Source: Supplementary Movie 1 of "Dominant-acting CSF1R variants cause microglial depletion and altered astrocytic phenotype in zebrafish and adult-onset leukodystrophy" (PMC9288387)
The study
The authors put disease-type missense variants into the zebrafish gene csf1ra, which encodes a receptor important for microglia, and examine brain cells in living larvae and in patient tissue.

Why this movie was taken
To follow the handling of myelin placed in the brain. Human myelin labelled with pHrodo (magenta), a pH-sensitive dye used to show myelin in acidic compartments such as lysosomes, was injected into the brain at 3 days post-fertilization. Radial astrocytes, the fish counterpart of mammalian astrocytes, express her4:GFP (green). Microglia have no label of their own. Rows, top to bottom: controls (csf1ra+/+), V614M/+ (heterozygous), V614M/V614M (homozygous). Left: merge; right: greyscale, apparently the pHrodo channel alone. Anaesthetised larvae, confocal z-stacks of the midbrain, one every 3 min, starting 18 h after injection; the printed clock runs from 00:00 to 02:24 h. No scale bar.

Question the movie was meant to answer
Where is the pHrodo-myelin signal relative to the radial astrocytes, how does it behave over time, and does this differ between genotypes?

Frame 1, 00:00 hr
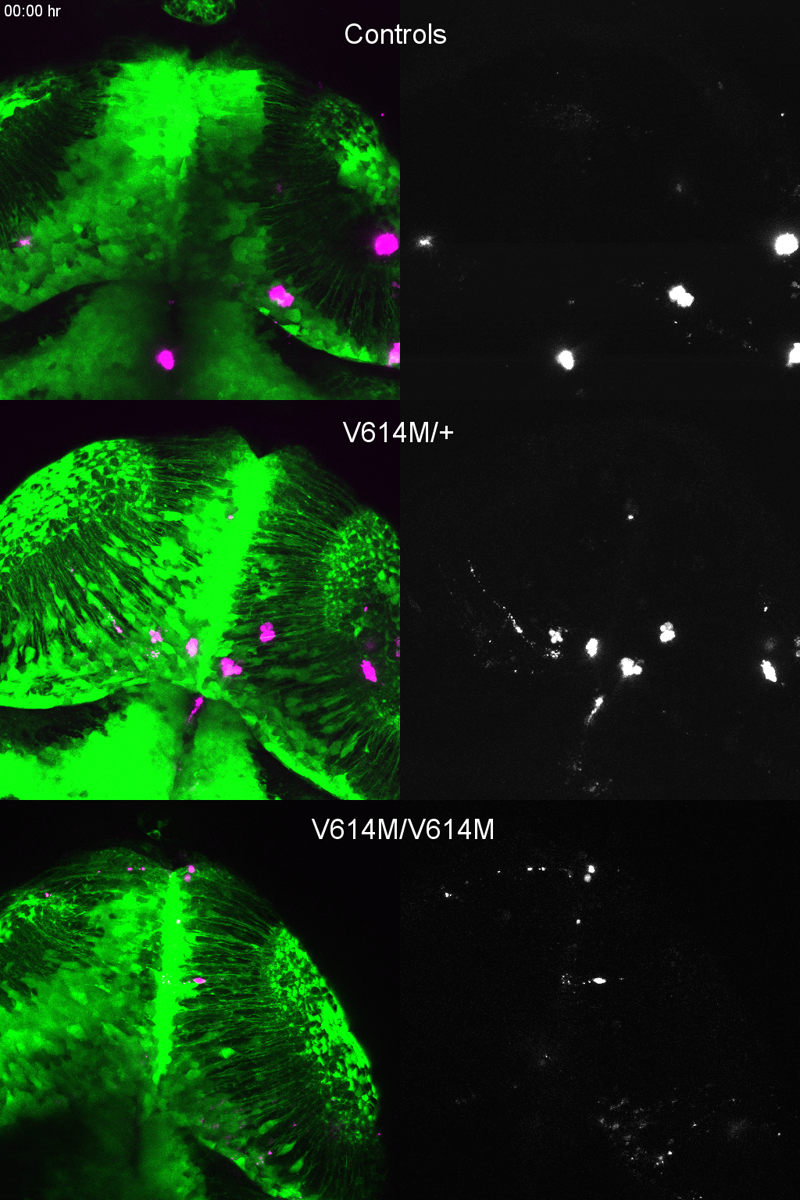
The midbrain here is spanned by radial astrocytes, whose her4:GFP marks a dense band at the midline and thin processes fanning across each tectal lobe toward the brain surface. Between them live unlabelled microglia, the main brain phagocytes, which normally engulf debris and break it down in acidic lysosomes. Csf1r signalling supports microglia, and in other work csf1ra loss-of-function larvae had about 80% fewer of them at 3 days (PMC6451432). Injected myelin therefore asks who takes up debris when this receptor is altered: because pHrodo brightens in acid, strong signal suggests myelin already inside acidic compartments.

Eighteen hours after injection, uptake has evidently occurred in all three larvae, but its packaging differs. The control holds most signal in a few large, compact, cell-sized bodies without matching GFP, probably microglia packed with phagolysosomes. The heterozygote has several lobed clusters of this kind, plus fine puncta strung in a line, as if inside a slender process. The homozygote lacks the large bodies: it has a pair of small round deposits at the front of the midline, small puncta, a loose scatter of faint puncta near the back margin of the tectum, and one spindle-shaped deposit with a row of dots lying parallel to the radial processes beside the midline. The spindle suggests that radial astrocytes carry myelin there, though overlap in a z-stack cannot prove it, and injected dose may vary between larvae.

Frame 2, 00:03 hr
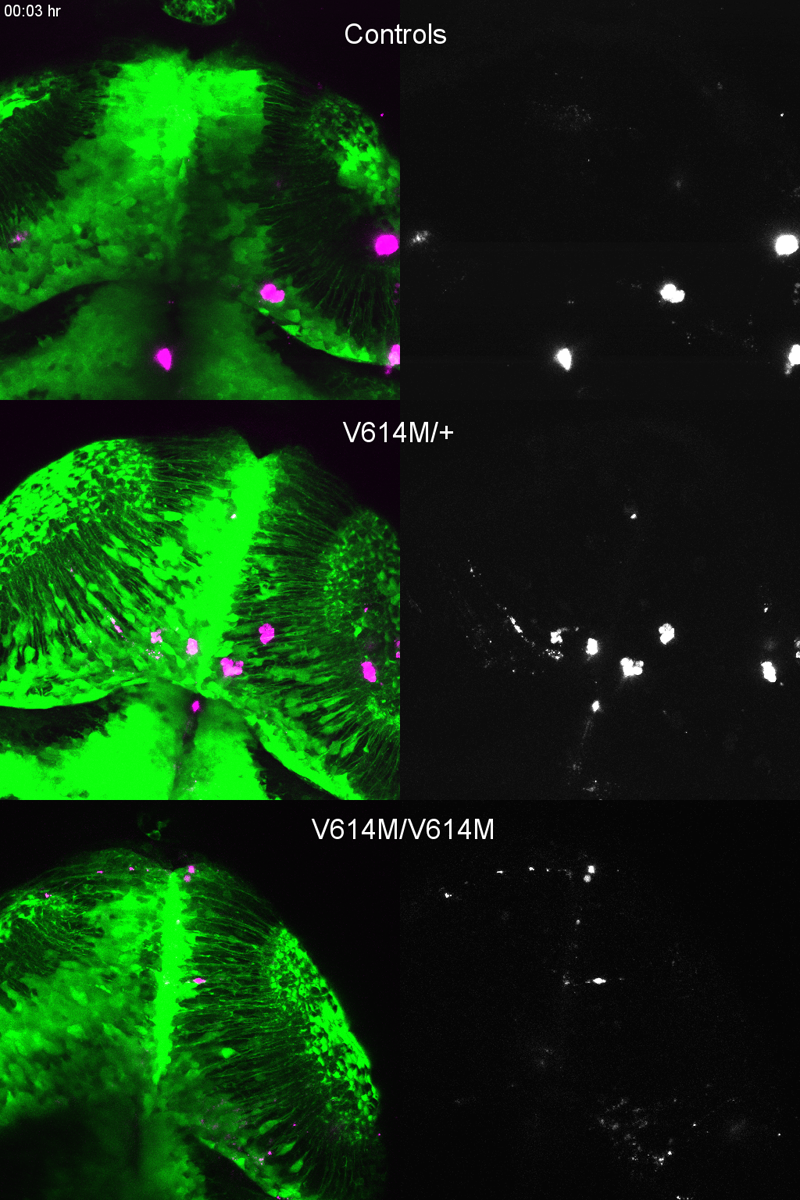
The cells holding the large myelin loads are alive and motile, which strengthens the case that they are microglia or related macrophages. In three minutes, while the radial astrocytes around them keep their layout, the heterozygote's elongated myelin-filled body at the midline just behind the tectal lobes draws in its tail and becomes a compact spot, and the smaller lobed cluster beside the strung puncta reaches a thin arm with a speck of myelin toward the midline. In the control, the two-lobed body near the tectal margin shifts slightly and changes outline, while a small deposit in the opposite lobe loosens into fainter specks. Probably actin-driven cell movement is carrying and reshuffling full phagolysosomes, since digestion would hardly be visible this fast. The heterozygote's GFP pattern changes as if the focal depth had shifted a little, so its smallest changes need caution.

In the homozygote, the spindle deposit stays put along the radial processes, as expected for cargo in an anchored cell. The puncta lined up near the front of the tectum change spacing along the same line, perhaps vesicles moving within a thin process, though one interval cannot separate transport from flicker.

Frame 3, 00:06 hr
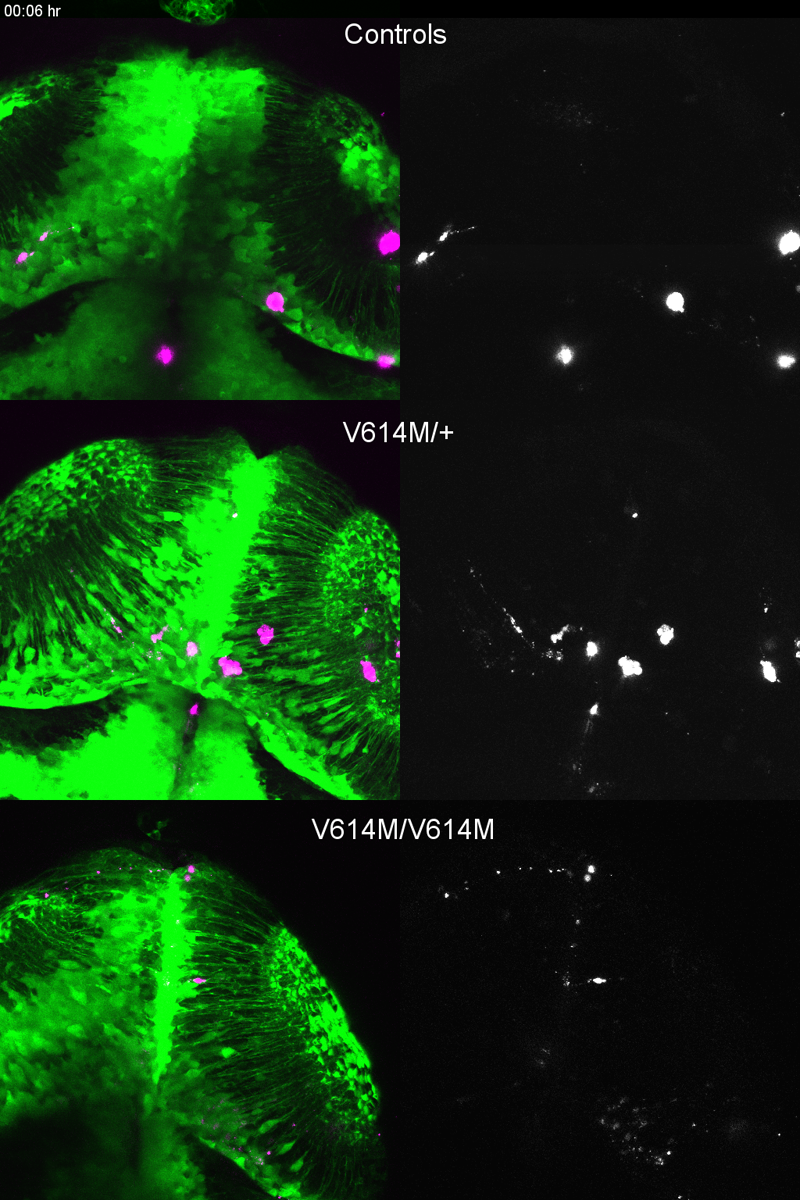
A heterozygous phagocyte begins to send its myelin along an arm. The lobed cluster beside the strung puncta draws out toward the midline, part of it now lying within the arm it held out at 00:03, so phagolysosomes are probably being moved into a leading process. The midline body behind the tectum becomes pointed again, so its earlier retraction was part of ongoing shape cycling. The strung puncta keep their line. The GFP pattern again shows a slight focal shift, so small changes need caution.

In the homozygote, the spindle hardly changes, consistent with cargo in an anchored cell, while the dots at the front of the tectum take up new spacings along the same path, a second interval in which only these dots rearrange.

The control cannot be read at this time. Its panel is an exact repeat of the control image printed at 01:00, evidently a misplaced frame, so the sudden changes in its loads here are not cell behaviour.

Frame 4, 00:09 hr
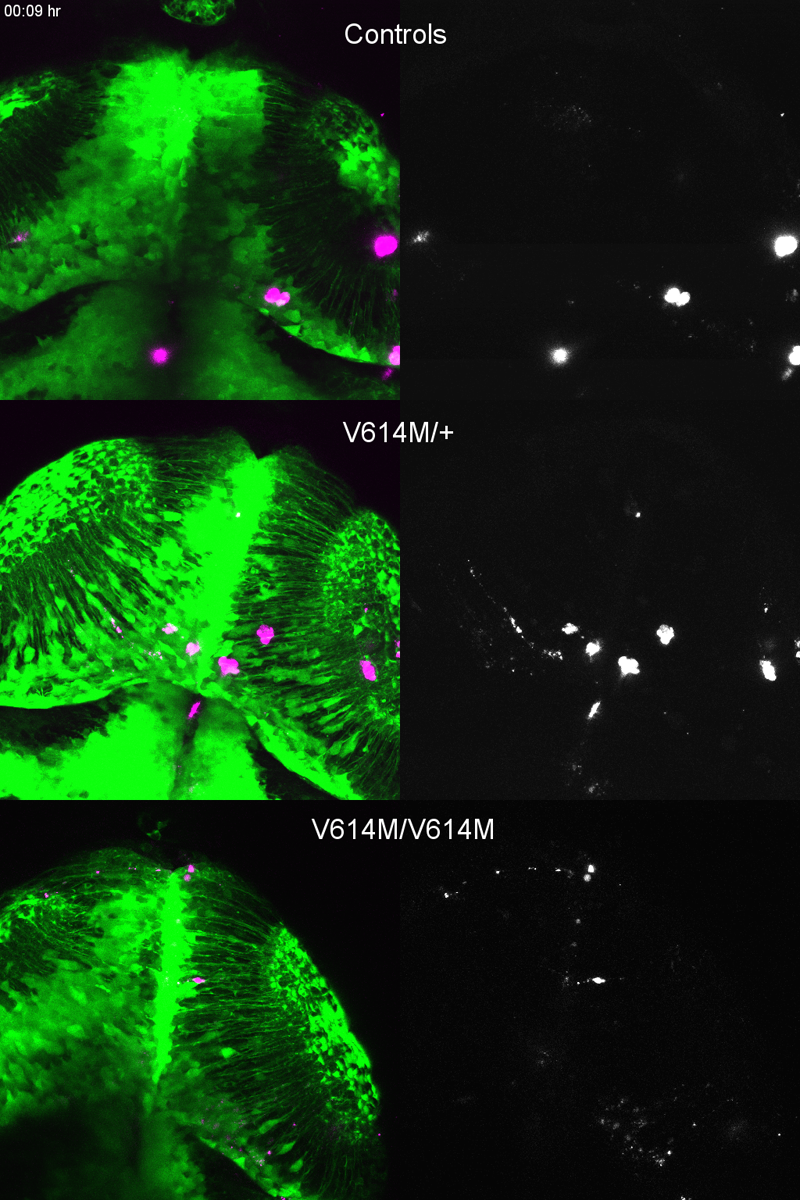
The heterozygote's small phagocyte beside the strung puncta completes a short move: its lobed cluster leaves its old place and gathers where the arm had reached, about its own width nearer the midline and slightly forward. The arm was therefore followed by the load rather than withdrawn, as expected if a leading process is extended first and the cell then pulls its phagolysosomes after it. The midline body behind the tectum lengthens again, while the strung puncta stay on their line.

The control's phagocytes change little from 00:03. The load at the tectal margin keeps its two lobes, which part slightly, beside GFP-labelled cells that hold their places; the midline load behind the tectum rounds up; and the opposite lobe still holds only faint specks. Their hosts are thus reshaping in place, not travelling.

The homozygote's spindle remains anchored, but the dots at the tectal front again change spacing along one path, which supports confinement within a thin process without proving transport.

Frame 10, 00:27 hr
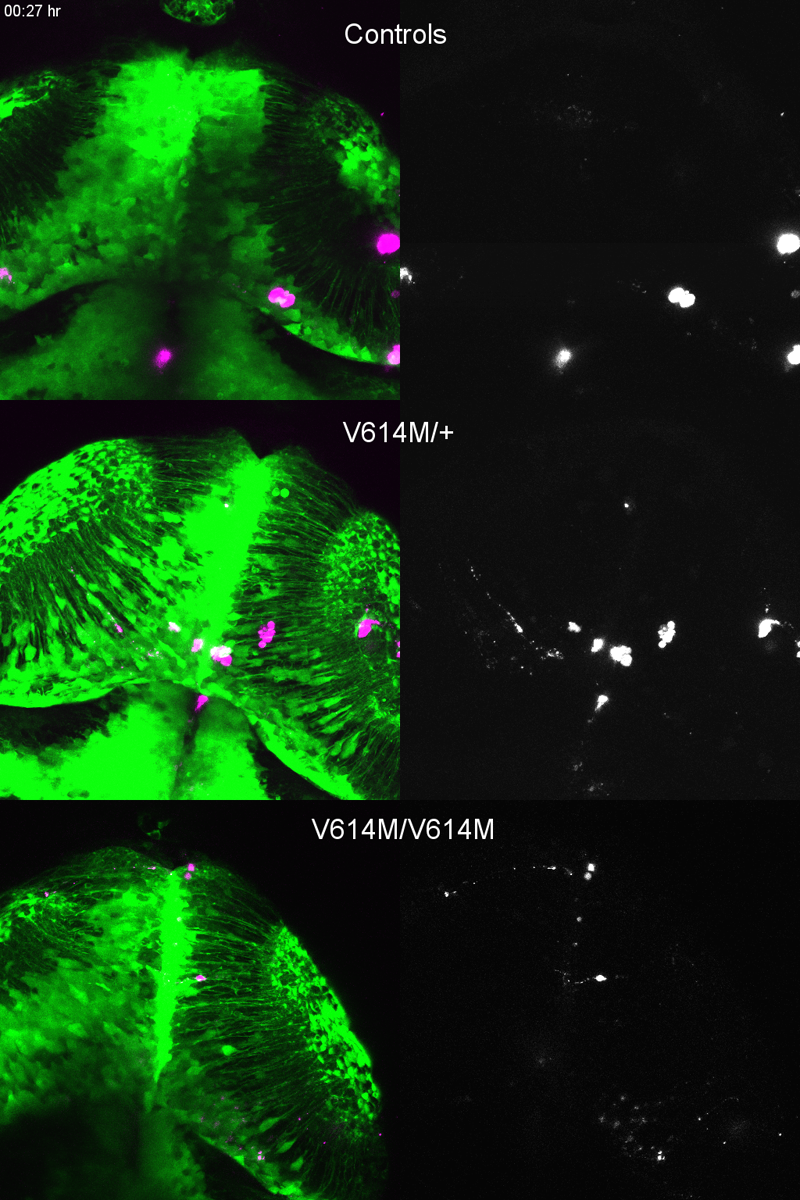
Some phagocytes now migrate, carrying myelin through an astrocyte scaffold that stays in place. In the heterozygote, the load within the lateral lobe moves steadily forward over 18 minutes. A small deposit appears ahead of it by 00:12, and load and deposit have joined by 00:24, when the load bends into a hooked body with a tapering arm. A microglia-like cell is probably sending small vesicles into a leading process and pulling its phagolysosomes along behind. Other puncta still farther ahead remain separate, so their uptake is not seen. Its neighbour stretches into a chain of rounded lobes, as if separate phagosomes were lining up in an elongating cell, while the strung puncta keep their line.

In the control, the faint deposit in the opposite lobe travels outward and backward to the field edge, then brightens, which fits a wandering cell whose load also changes depth. The two-lobed load barely changes, so activity is intermittent.

In the homozygote, the spindle stays anchored along the radial processes and only the frontal dots respace along their path. GFP at the spindle, no brighter than the tissue beside it at the start, is now about 1.3 times brighter, which fits astrocyte-held myelin but does not prove it.

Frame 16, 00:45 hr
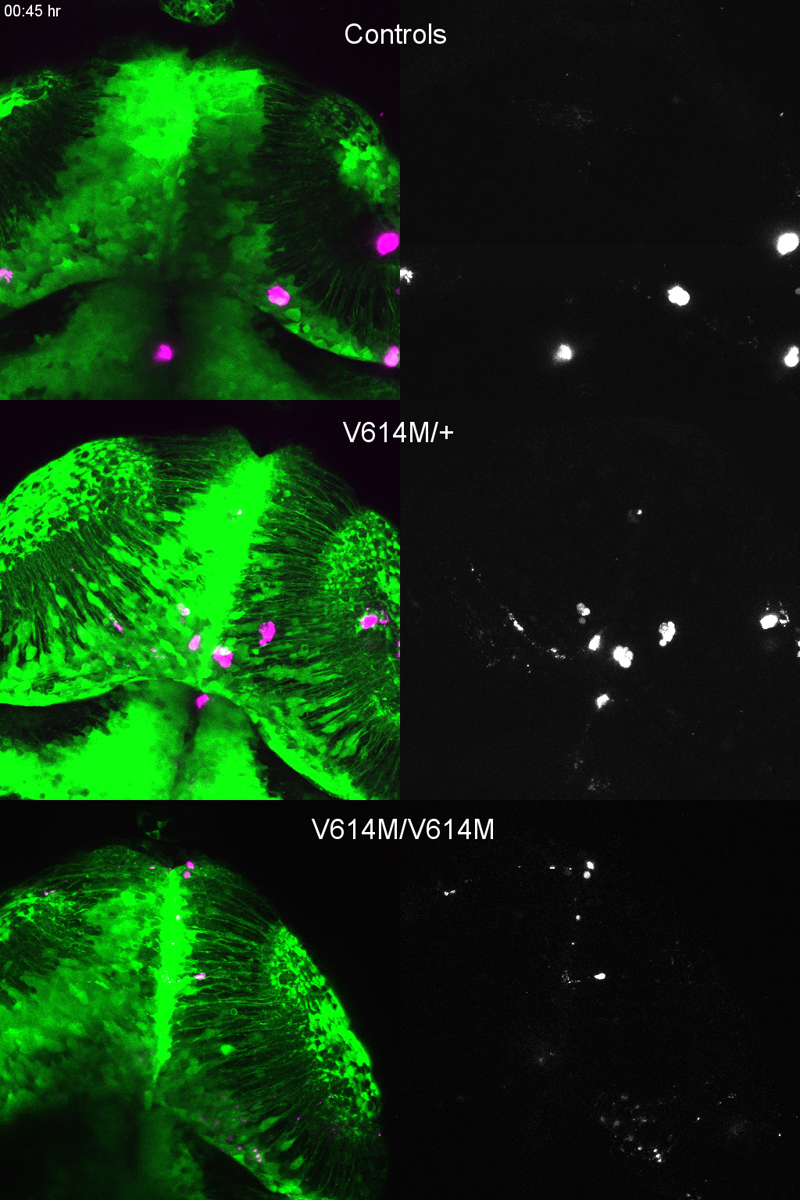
The phagocytes mostly rearrange their loads in this interval rather than travel. In the control, the two lobes at the tectal margin close into one compact mass between 00:30 and 00:33 and stay together, so phagosomes were probably drawn in quickly around a rounding cell body. In the heterozygote, the lateral load stops advancing and becomes compact, while its hooked arm breaks into small deposits that reach outward and then curl forward, as if vesicles were left inside a turning process. The puncta that lay ahead of it are still separate, so engulfment of them is not seen. The chain-like neighbour shortens only slightly.

Movement still comes in bursts: a smaller heterozygous load beside the midline holds its place until about 00:39, then shifts forward within minutes and loosens into lobes, while nearby astrocytes stay put.

In the homozygote, most dots along the frontal arc disappear, leaving a few near its ends. Vesicle transport or movement out of the imaged depth could explain this; loss of acidity is less certain. The fine dots on the spindle's outward side also fade, but the spindle stays anchored, so stable position does not mean its cargo is static.

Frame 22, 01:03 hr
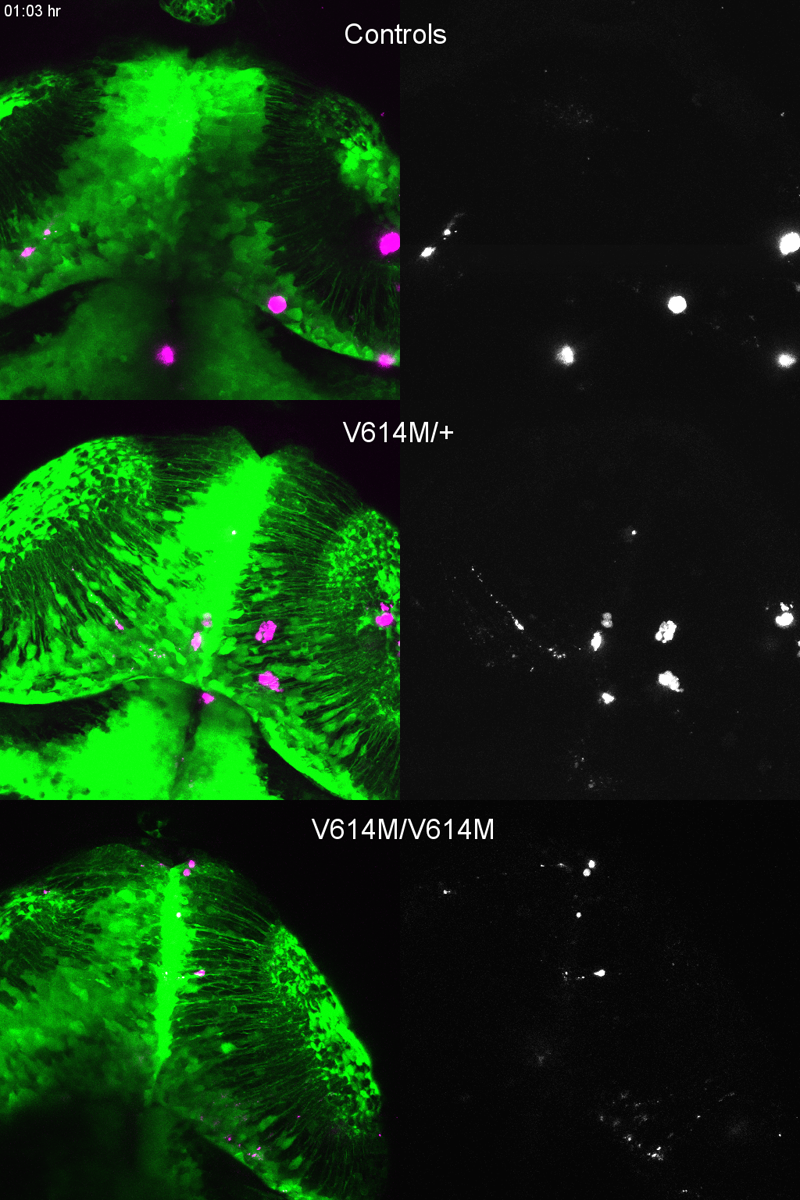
Phagocytes move myelin independently of one another through a still scaffold of radial astrocytes. In the heterozygote, the large load beside the midline travels outward and backward across the radial processes over 18 minutes, while its chain-forming neighbour stays put. A smaller load jumps toward the midline between 00:48 and 00:51, then stops, so its host again moves in a burst. The lateral load slides a short way outward, and the small deposits on its outward side swing round to its forward side, still separate from it, probably vesicles in a process that is changing direction. A punctum just beyond stays in place and is not seen to be taken up.

In the control, the wandering deposit comes back in from the field edge, stretched forward with small fragments ahead of its main body, probably vesicles inside a leading process. The load at the tectal margin instead rounds into a near-sphere and slips slightly backward.

In the homozygote, dots reappear along the frontal arc at about 00:51 to 00:54 and thin again by 01:03. That makes loss of acidity less likely than vesicle traffic or focal change. The spindle remains anchored, with dots trailing from it toward the midline.

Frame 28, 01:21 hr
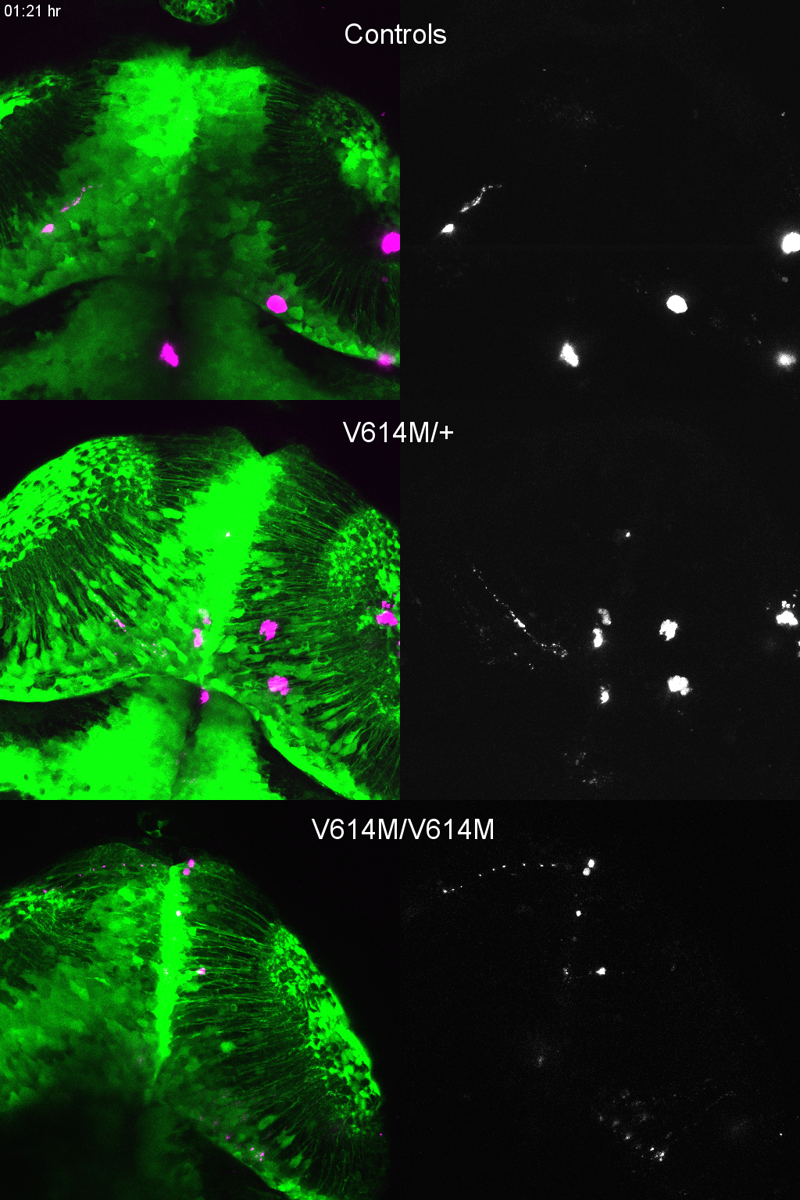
In the control, the wandering phagocyte probably travels by pushing out a thin process and pulling its load along behind. Its main myelin body moves inward and forward between 01:03 and about 01:12, then pauses, while the fragments ahead spread into a longer, broken line past still radial astrocytes. This supports my earlier leading-process reading. The load behind the tectum elongates without travelling far.

In the heterozygote, the large load that was crossing the radial processes makes one last outward step by 01:12, then stops and becomes a compact, lobed cluster. Its neighbour stays in place, so each phagocyte again follows its own start-stop rhythm.

In the homozygote, the frontal arc flickers, then fills with regularly spaced beads by 01:21. The repeated use of one path supports confinement in a thin process, probably astrocytic, though its owner is unproven. One fast vesicle caught in successive optical slices could also look like a row. The spindle stays anchored but shortens its trailing end.

